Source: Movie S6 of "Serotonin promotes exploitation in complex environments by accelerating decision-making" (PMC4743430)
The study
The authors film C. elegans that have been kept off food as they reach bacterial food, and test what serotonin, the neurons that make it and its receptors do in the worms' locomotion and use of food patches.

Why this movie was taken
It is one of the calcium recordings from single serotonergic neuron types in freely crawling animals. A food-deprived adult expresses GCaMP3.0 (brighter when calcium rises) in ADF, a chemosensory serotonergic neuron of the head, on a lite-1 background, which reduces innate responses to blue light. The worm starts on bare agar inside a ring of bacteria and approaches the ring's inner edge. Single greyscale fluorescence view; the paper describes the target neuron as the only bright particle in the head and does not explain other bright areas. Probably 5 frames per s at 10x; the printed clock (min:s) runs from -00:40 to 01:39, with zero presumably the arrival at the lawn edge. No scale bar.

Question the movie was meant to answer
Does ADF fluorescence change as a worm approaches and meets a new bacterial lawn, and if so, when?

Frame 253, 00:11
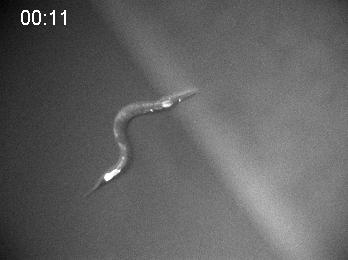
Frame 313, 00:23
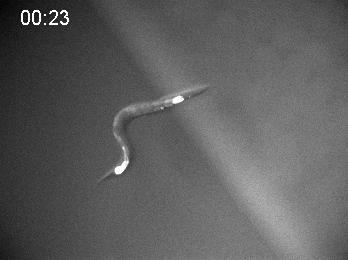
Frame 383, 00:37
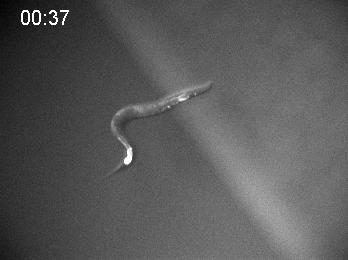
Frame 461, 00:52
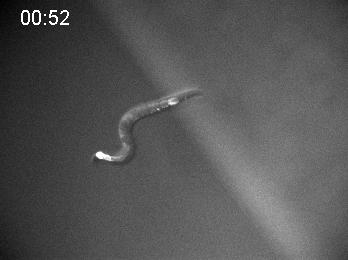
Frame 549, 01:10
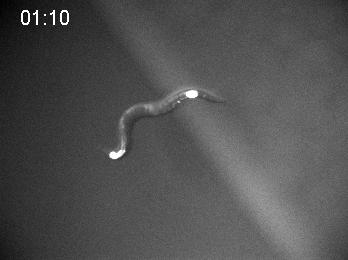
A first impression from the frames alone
Anterior gut fluorescence pulses repeatedly after contact, faster than the defecation rhythm. Seen: five filled, saturated phases begin near 00:02, 00:22, 00:38, 01:03 and 01:27, separated by patchy phases. The intervals are about 16 to 25 s, less regular than my summary implied. Specks nearby do not follow the pulses. Inference: calcium may rise rhythmically in the first gut cells that express the reporter unintentionally. Established work gives the defecation calcium cycle a longer period on food, so this could be a different local rhythm or an altered state after fasting. Rotation and clipping could exaggerate it.

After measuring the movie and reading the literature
Front gut cells pulse every ~22 seconds
In the one hungry worm filmed here reaching food, the front end of the gut, not the neuron being studied, brightened and dimmed five times about every 22 seconds, roughly twice as fast as the worm's known gut calcium rhythm; a second worm in another movie did not clearly do this.

The movie was made to watch ADF, but its most rhythmic signal is a large bright body just behind the pharynx. In this one worm it brightens five times after the lawn is reached, peaking at 6.0, 24.4, 44.8, 69.2 and 92.4 s: intervals of 18-24 s, each pulse 7-9 s wide, growing from 1.34-fold to about 1.87-fold. The 22.8 s autocorrelation was not matched in 3000 simple noise simulations. The observation is confirmed.

What could not be tested comes first. There is no red reference, no unsaturated copy, no fed or mutant worm and no usable score of defecation contractions. The only other movie that shows this gut ring, S5, gives no clear repeat (0 of 1): its variation is a fifth as large, with only a weak 22 s recurrence.

Artefacts explain the pulses poorly. Peaks are clipped, but that flattens them, and unclipped pixels pulse just as clearly. A speck a few pixels behind, mid-body sharpness and the speck's sideways position, a coarse sign of roll, do not follow (r -0.06 to -0.13). Background drifts smoothly. Movement is the main worry: backward motion occupies 47% of pulse samples and 10% of gaps, and only pulse 2 is free of any speed or posture change. That pulse is nevertheless as distinct.

In S5 the body splits into a two-by-two block pattern, as expected of the first ring of gut cells. Unintended gut expression of GCaMP3 is an inference, and so is calcium rather than pH.

The period is about half the 45-60 s published for gut calcium waves and defecation; the clock agrees with the stated frame rate. A local rhythm is not supported. The rear gut rises within 0-2 s of the front in pulses 2-4, r=0.81 up to 78 s, though it is always clipped, lacks a clear first pulse and later diverges. A fast state of the ordinary gut oscillator fits at least as well. Nor can food contact be called the trigger: there are 40 s of baseline, with a small bump at -31 s and weak recurrence near 24 s.

The parts of the source paper I read, and both calcium figures, do not mention or plot gut fluorescence. The nearest work shows 45 s gut waves in moving worms and 18 s cycles in flr-1 mutants. What is left as new is a fast rhythm in one refed worm without such a mutation: a single-animal lead, best tested with unsaturated red/green gut imaging while scoring contractions.

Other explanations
1. Body roll, bending or focus: about 15%. For: patchy pattern between pulses; backward movement in 47% of pulse samples against 10% between; posture or speed changes around 4 of 5 pulses. Against: pulse 2 is as clear with hardly any change; correlation with posterior bend -0.04; speck, sharpness and roll proxy flat. The roll proxy is coarse.

2. Display scaling, lamp flicker or clipping: under 3%. Background and speck do not pulse; clipping flattens pulses and cannot create them.

3. pH acting on GCaMP, or moving fluorescent gut contents: about 10%. For: luminal acidity reaches the anterior gut for 3-7 s per cycle, similar to the pulse width. Against: that cycle is also about 50 s. Not tested.

4. Ordinary 45-50 s wave with a mis-set clock: about 3%. The clock agrees with 5 frames/s over 697 frames; stretching it twofold would make an already slow worm implausibly slow (inference). Body contractions could not be scored: path length between gut ends follows tail curling.

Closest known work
Nearest, opened:
PMC9120479 (passages): gut GCaMP6f in freely moving worms, calcium waves about every 45 s. Same: rhythmic gut calcium. Differs: twice the period; not a refeeding test.
PMC2409367 (passages): normal cycle 45-50 s, altered by temperature and food availability; waves in the reverse direction have been seen; flr-1 mutants average 18 s (CV 19%). Same: a fast gut cycle is possible. Differs: mutant, scored by behaviour.

Also opened as passages:
PMC9374441: flr-1 mutants show many cycles under 30 s; luminal acid reaches the anterior gut for 3-7 s.
PMC4657007: defecation, period 50-60 s, is coupled to a brief retreat before expulsion; here pulses also go with backward movement.
PMC13675006: the first gut ring responds distinctly to fasting and refeeding at the translational level; no calcium imaging in the passages.

Left as new: an 18-24 s brightening rhythm in the front gut of one refed worm without a known short-cycle mutation. Ten searches (the last is) found no such report; older gut-calcium papers outside the open collection could not be read.

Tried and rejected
A halo measure outside the gut ring was unusable because the worm crosses the lawn edge. Gut length as a sign of posterior contraction was rejected because it follows tail curl and path smoothing. A whole-gut kymograph showed no convincing travelling wave, but the mid-gut is dim. A first midline script failed on a library option and was rerun. A repeat in S5 was considered because of peaks about 22 s apart and a 22.2 s autocorrelation of 0.37, but not accepted: small, few cycles, and partly linked to sharpness (r=0.89 for the 80th percentile, 0.13 for the integral).

